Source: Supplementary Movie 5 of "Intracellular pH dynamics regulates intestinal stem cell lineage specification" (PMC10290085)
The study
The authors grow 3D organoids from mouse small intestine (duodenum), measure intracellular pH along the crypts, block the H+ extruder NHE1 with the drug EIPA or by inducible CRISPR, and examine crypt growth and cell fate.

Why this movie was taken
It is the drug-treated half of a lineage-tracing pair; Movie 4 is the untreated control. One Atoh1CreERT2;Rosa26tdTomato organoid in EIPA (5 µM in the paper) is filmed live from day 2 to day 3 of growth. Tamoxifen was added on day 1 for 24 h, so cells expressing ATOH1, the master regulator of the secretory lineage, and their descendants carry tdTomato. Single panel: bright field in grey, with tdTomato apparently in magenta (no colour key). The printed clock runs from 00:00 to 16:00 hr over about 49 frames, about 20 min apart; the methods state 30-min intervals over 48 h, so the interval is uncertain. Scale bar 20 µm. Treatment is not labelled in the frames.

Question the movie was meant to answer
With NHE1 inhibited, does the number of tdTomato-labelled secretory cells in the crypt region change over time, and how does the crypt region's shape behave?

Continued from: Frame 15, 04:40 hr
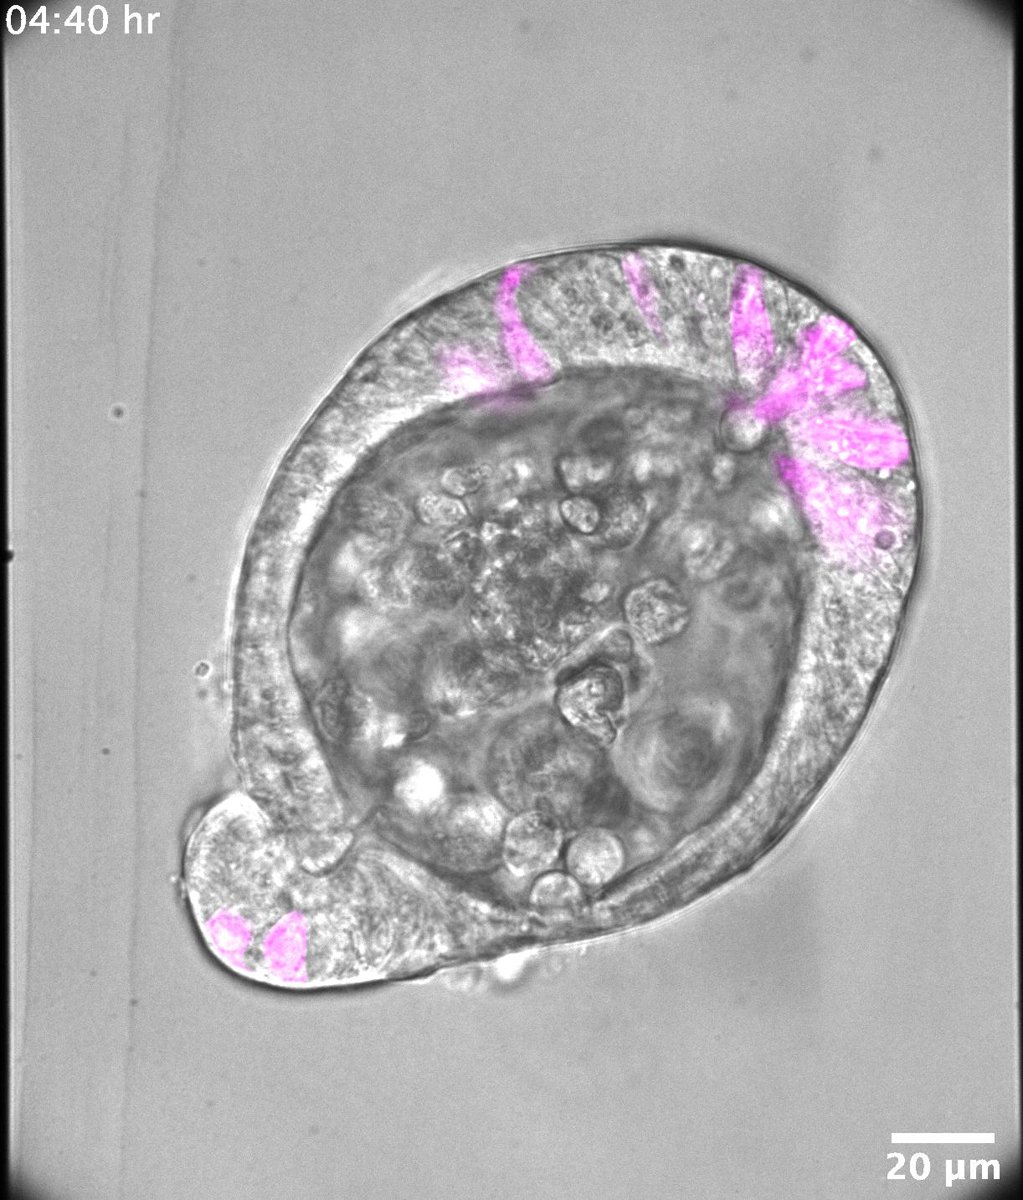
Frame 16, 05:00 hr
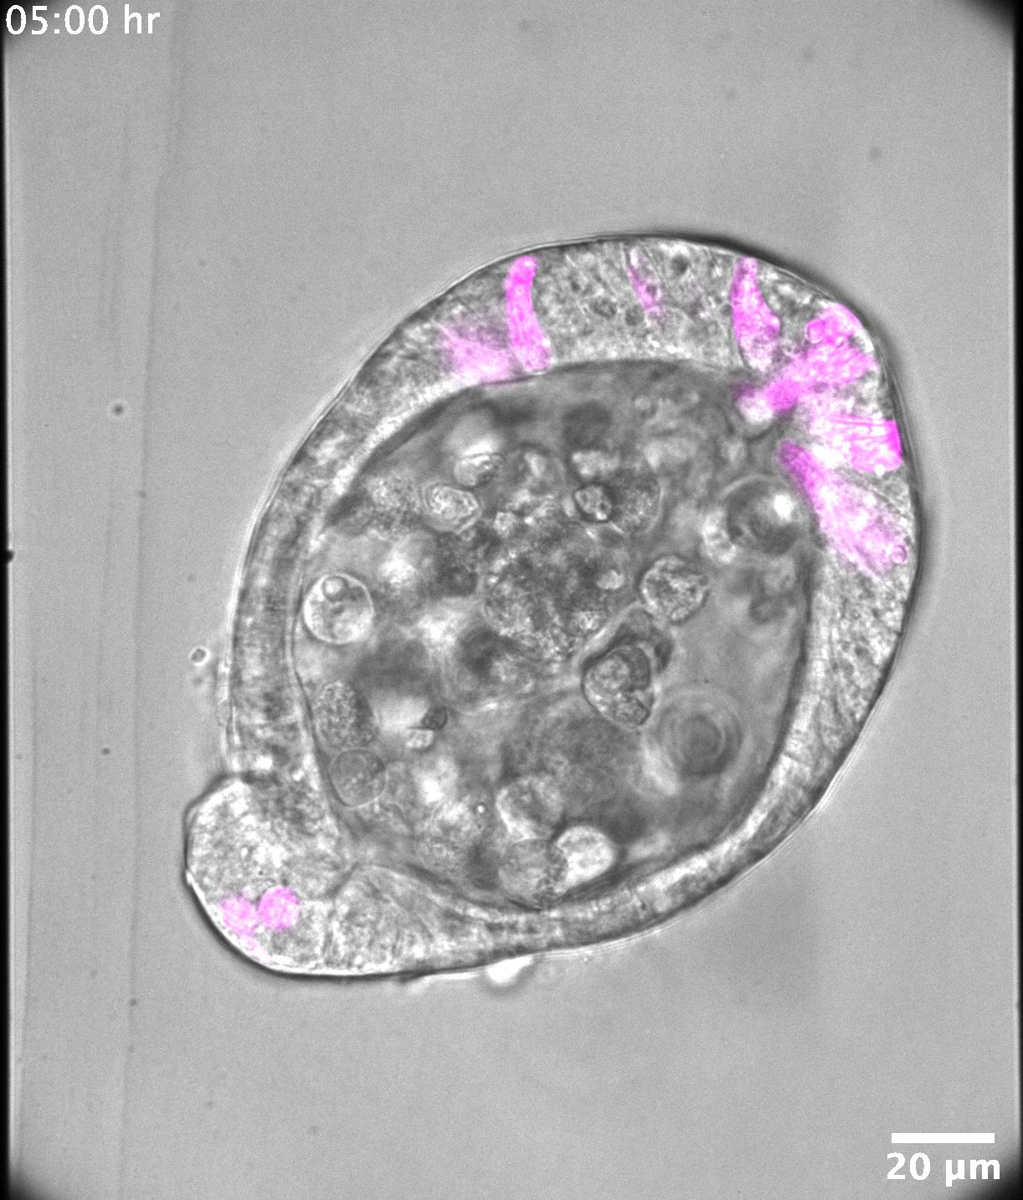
The bud keeps two tdTomato bodies, so the gain persists into a second frame, but division is still unproven. The pair draws together until the two touch, each now a rounded body about 8 µm across, and the one farther from the tip sits several micrometres more apically once whole-organoid drift is allowed for. Post-mitotic daughters usually reinsert basally, so this movement does not particularly favour recent division; two neighbours, or lobes of one cell cut at a new depth, fit as well.

The wall beyond the neck looks thicker again along a smoother lumen, which weakens the earlier reading of pressure-driven thinning there. Focus probably changed, since the bud's apical crease also fades and many luminal globes are replaced. One new globe, about 13 µm wide and vacuolated, resembles a swollen shed cell, but its origin was not seen.

The flank cell thickens into a column spanning the wall. The opposite cluster still converges apically without budding or a clear gain.

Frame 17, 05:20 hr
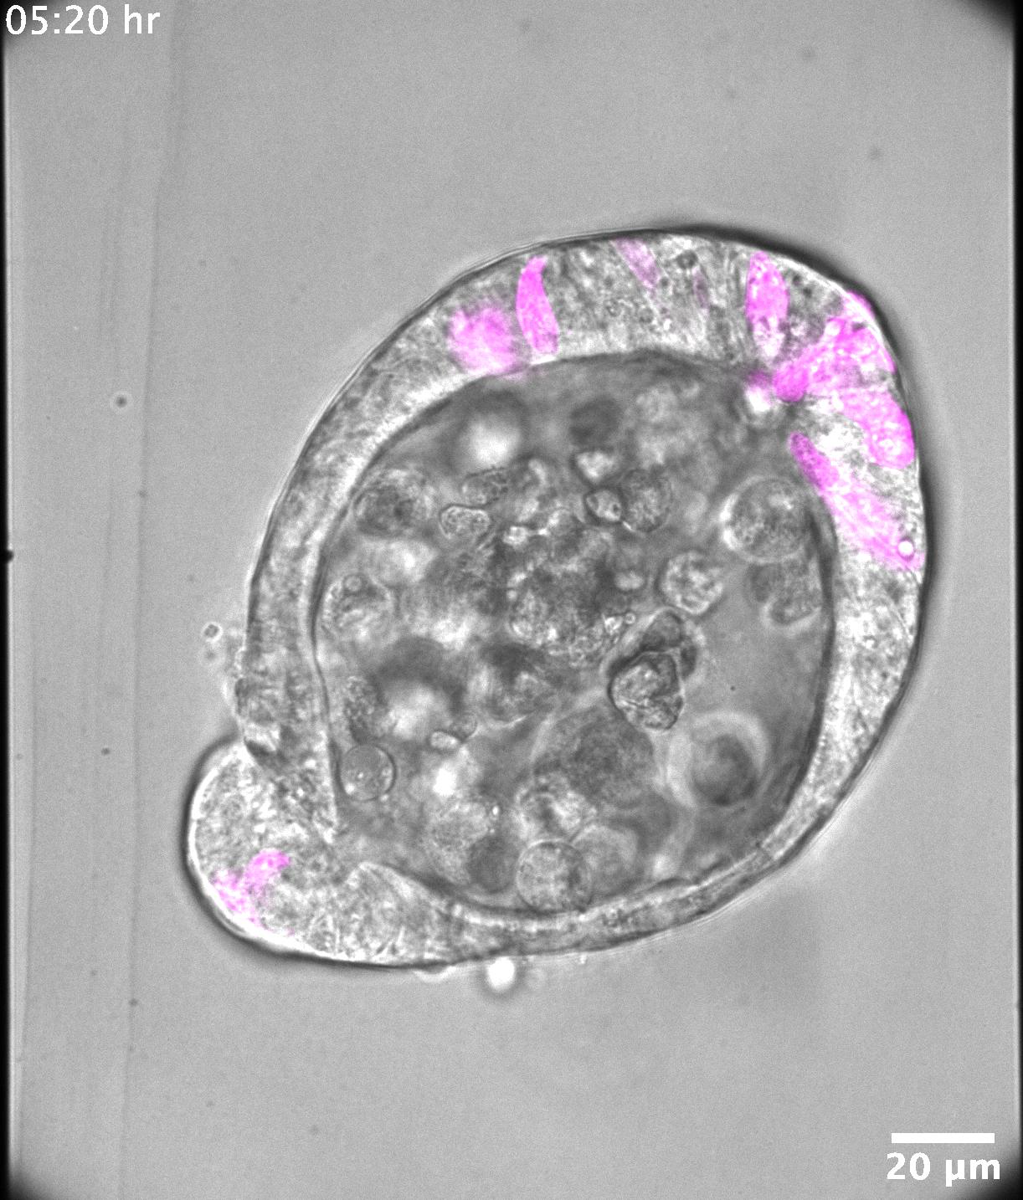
The bud's two tdTomato bodies no longer read as separate cells, so the gain in secretory cells noted earlier is now doubtful. They give way to one irregular, fainter streak with a compact apical end and a diffuse basal skirt. A single lobed cell changing shape, or two overlapping cells cut at a new depth, would explain this better than settled daughters of a division.

The main body is still filling: its cross-section reaches about 30% above that at 00:00, and since 01:20 the flank wall has thinned from about 30 to 22 µm. That fits stretching by luminal fluid. The body also shifts about 3–5 µm away from the bud, moving the cluster's basal edge outward along with the wall beside the neck, while the outermost edge of the bud stays in place. This shift deepens the cleft, so neither bud growth nor local bending at the neck is required; rotation of the organoid could contribute.

On the flank, the blurred labelled cell beside the column gathers into a rounded body about 15 µm across. Pre-mitotic rounding is possible, but no chromosomes are visible. The opposite cluster keeps its converging wedges, one with a clear basal vacuole, and still does not bud.

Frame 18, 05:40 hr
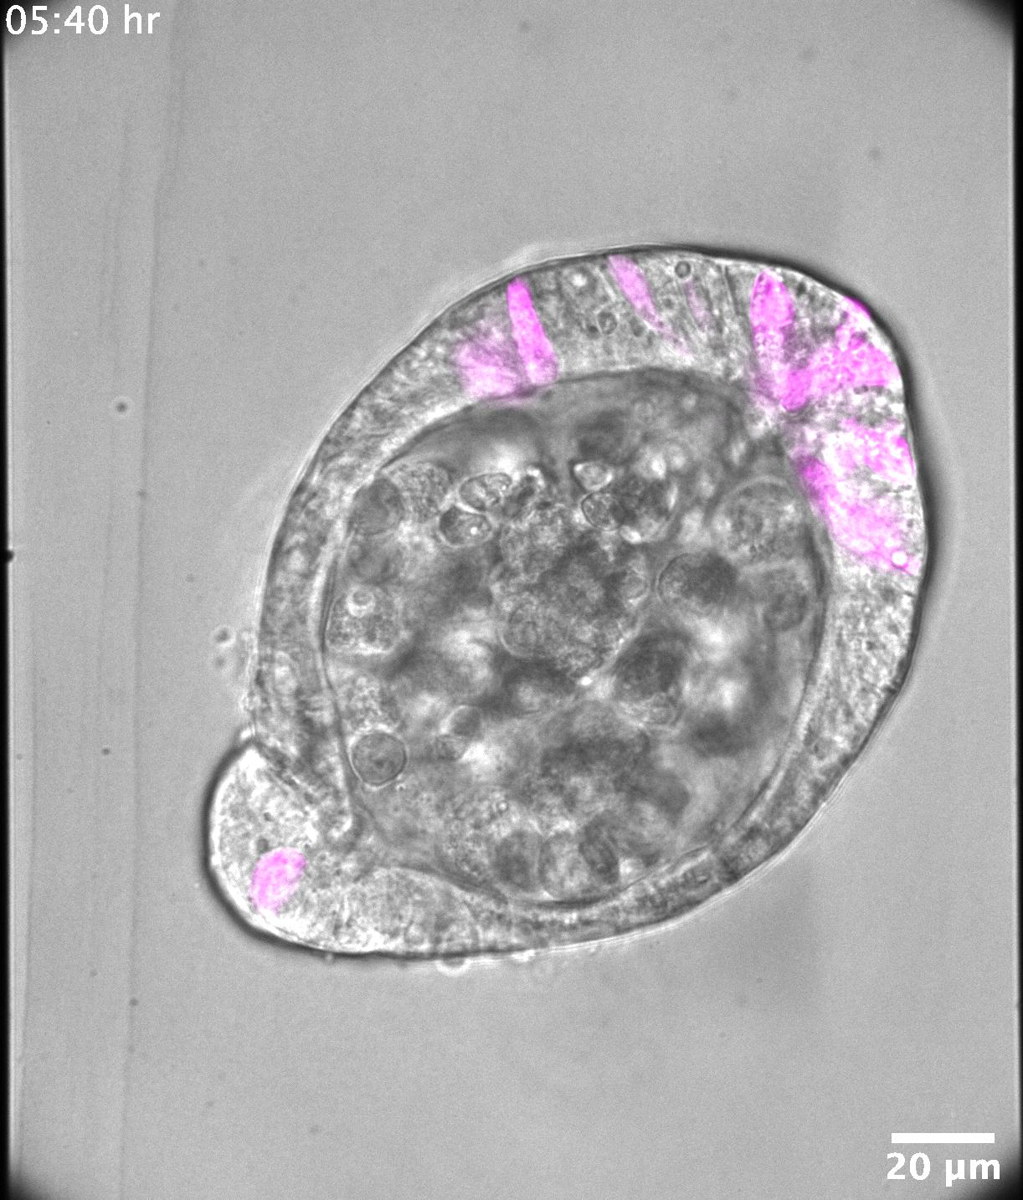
The organoid contracts slightly, with its lumen narrowing by several micrometres along and across while the walls keep roughly their thickness. Partial fluid loss from the lumen could do this, reversing part of the earlier widening. However, most of the shed cells in view have also changed, so a section farther from the organoid's widest plane is at least as likely.

The bud again holds one tdTomato cell: the faint streak with its basal skirt becomes a compact oval about 10–12 µm long, further weakening the two-cell reading at 04:40 and 05:00. Its tip sits about 4 µm inward along with the adjacent wall, so the bud is not growing, though its sharp neck persists.

On the flank, the rounded labelled cell becomes a wedge broadly meeting the lumen beside its columnar neighbour, making pre-mitotic rounding unlikely; no daughters appear. A slender labelled cell nearby becomes clearer, probably through focus. The opposite cluster still converges apically without budding or a countable gain.

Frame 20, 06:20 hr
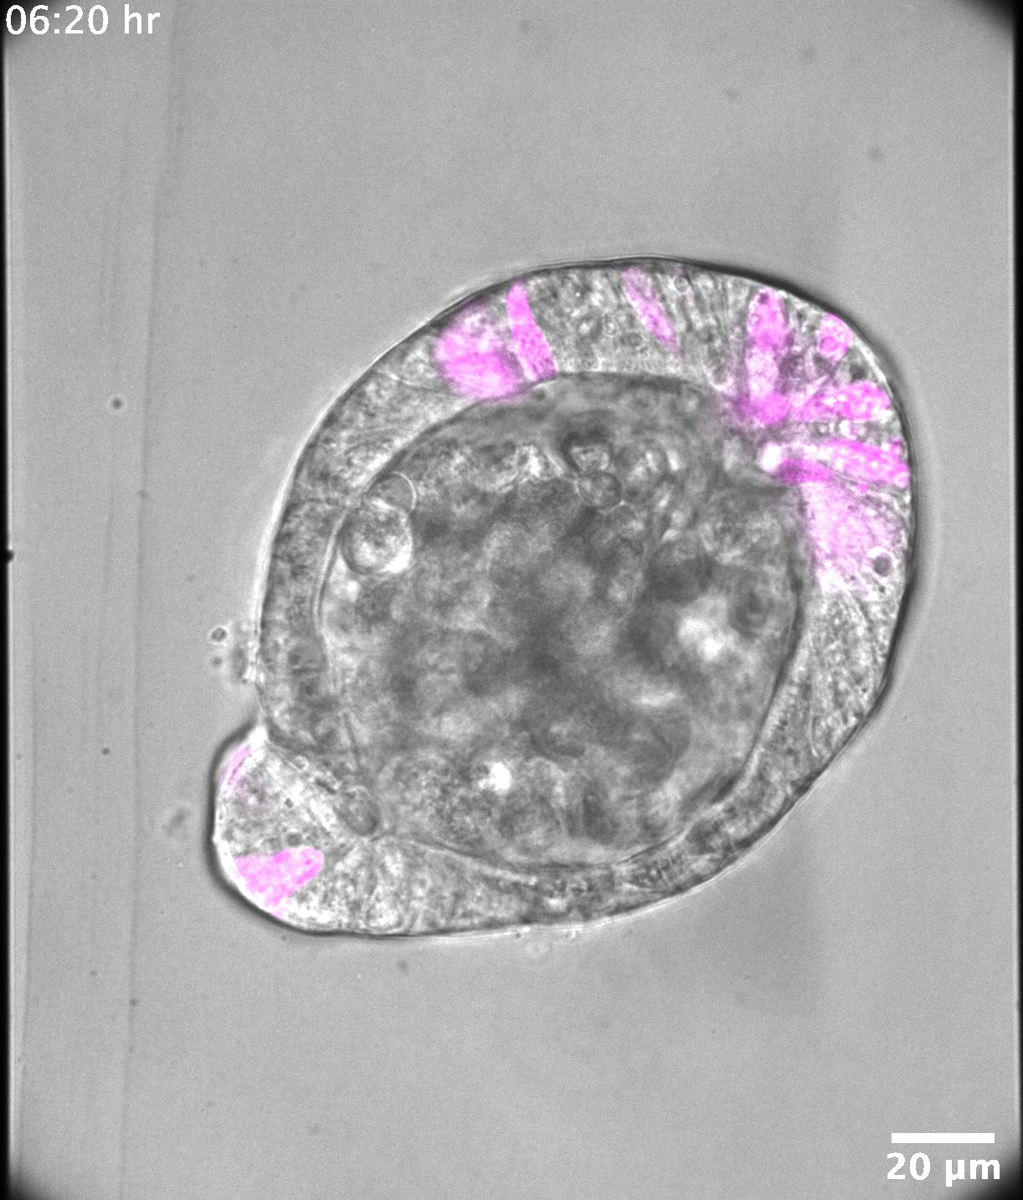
The organoid's cross-section continues to shrink, almost entirely in one step after 06:00 that takes about 6 µm from its length and 4–5 µm from its width. Fluid leaving the lumen would fit, and the same flank cells and cluster wedges stay in section, which argues against a large change of plane. However, the walls change thickness by only 1–2 µm instead of clearly regaining height. A basal vacuole in the cluster has flipped from bright to dark, and the luminal globes blur, so a somewhat different section may explain part of the shrinkage.

In the bud, the tdTomato cell lengthens from an oval into a wedge tapering toward the lumen, where neighbouring cell borders now also converge, as in a polarised crypt epithelium. A thin labelled sliver appears basally on the neck side, well away from it. This is probably the edge of another labelled cell entering the section, not a daughter, so the gain is unconfirmed. The bud does not grow.

The broader flank cell now extends farther basally without dividing. The opposite cluster resolves into separate granular wedges, supporting secretory maturation, but still has no bud.

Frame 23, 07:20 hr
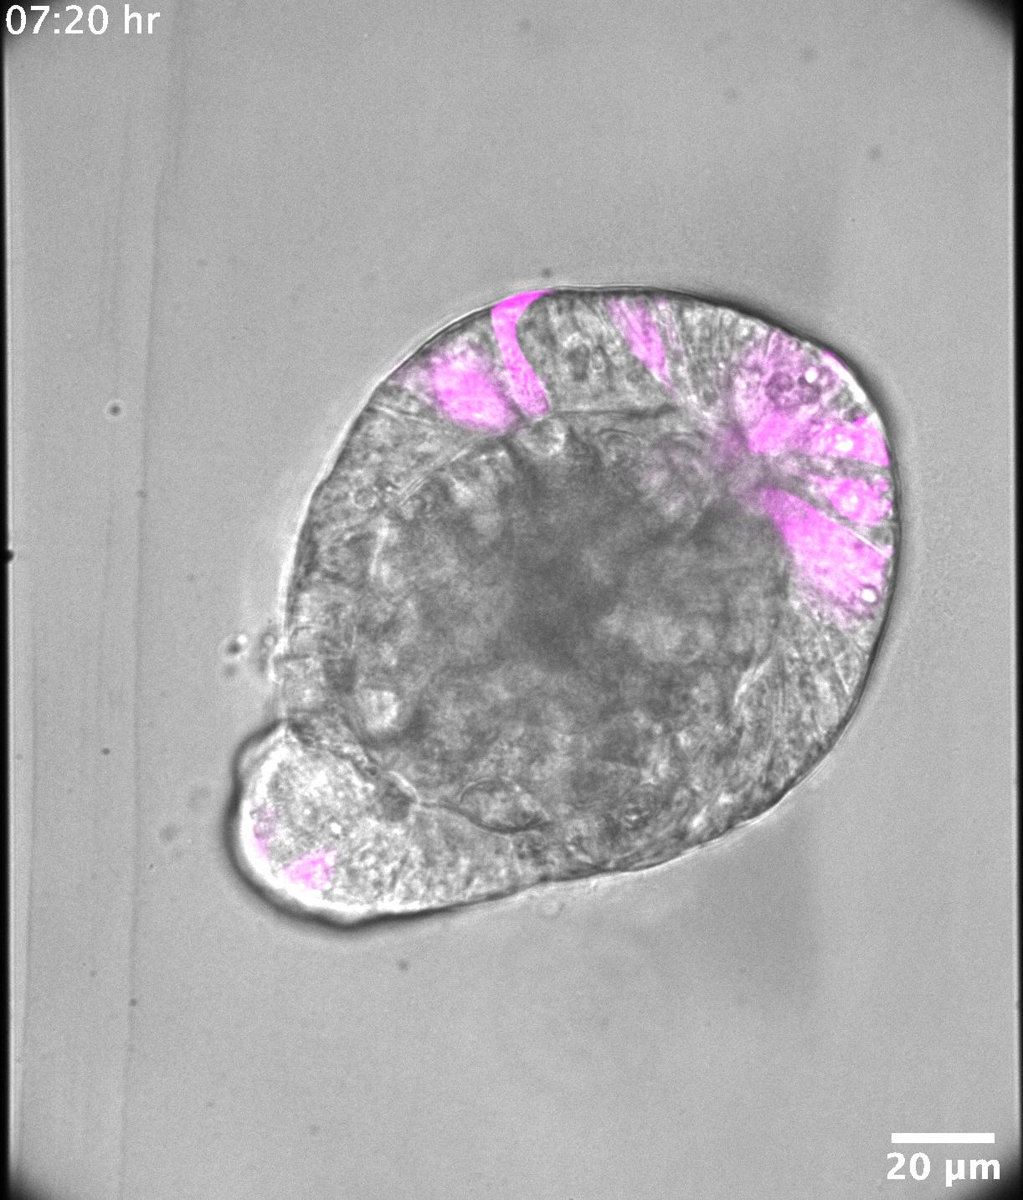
The organoid deflates abruptly rather than growing its crypt. Its outline is nearly steady until 07:00, then within 20 minutes it draws in by roughly 6–8 µm across, while the wall by the flank cells thickens from about 20 to 24 µm. Fluid escaping the lumen would let stretched cells regain height and pack the shed cells into a denser mass. This strengthens the case for fluid loss after 05:40, but blurred luminal borders and a vacuole turning bright again show that focus also changed.

The bud gains no secretory cell. Its tdTomato cell reads progressively smaller, down to a patch, and the labelled sliver on the neck side stays faint; sectioning probably explains this better than cell loss. The bud remains a dome set off by a one-sided cleft, its tip moving inward with the main body.

The columnar flank cell spreads a foot along the basal surface, staying integrated. In the opposite cluster, one wedge broadens around rounded inclusions, possibly secretory granules or vacuoles, without budding or a countable gain.

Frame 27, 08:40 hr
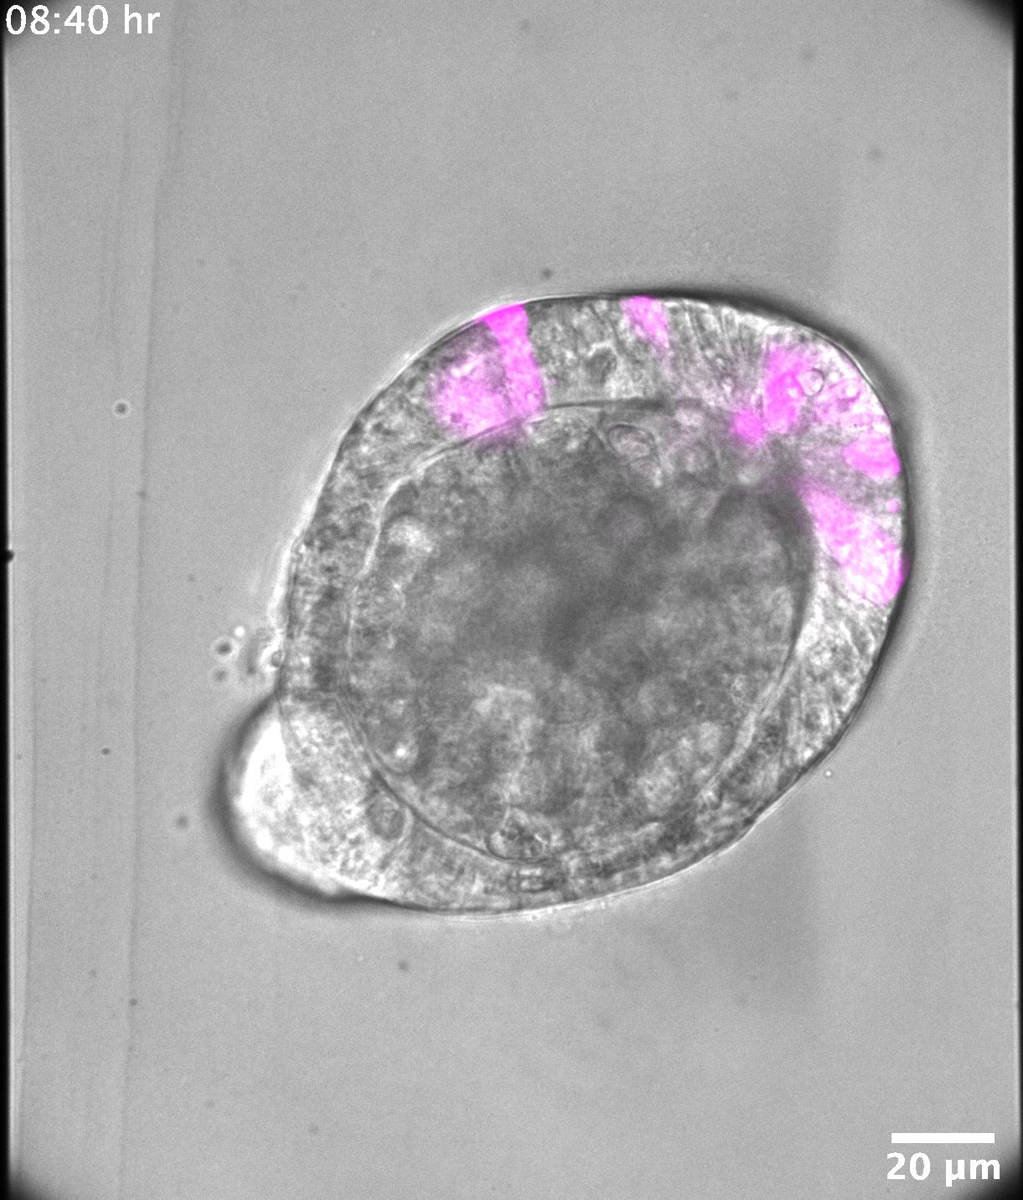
The bud has lost its tdTomato signal from view, but probably not its labelled cell. At 07:40 the shrinking patch and the neck-side sliver join into one crescent along the basal surface, then fade to a trace at 08:00 and to nothing by 08:20. Both may therefore belong to one cell spread around the bud's curve, which weakens the second-cell reading at 06:20. No labelled extrusion is visible, and the bud's borders blur into glare, so the section has probably left the cell's plane. The bud does not visibly grow.

The main body's deflation does not continue. The apical border becomes a smooth oval, while the flank wall thins from about 24 to 20 µm, as refilling would produce; focus could contribute.

The two neighbouring flank cells now abut without dividing. In the opposite cluster, a compact labelled body persists near the apical convergence from 08:00, perhaps a wedge's apical end or a cell rounding up; no chromosomes decide this. There is still no bud or countable gain.

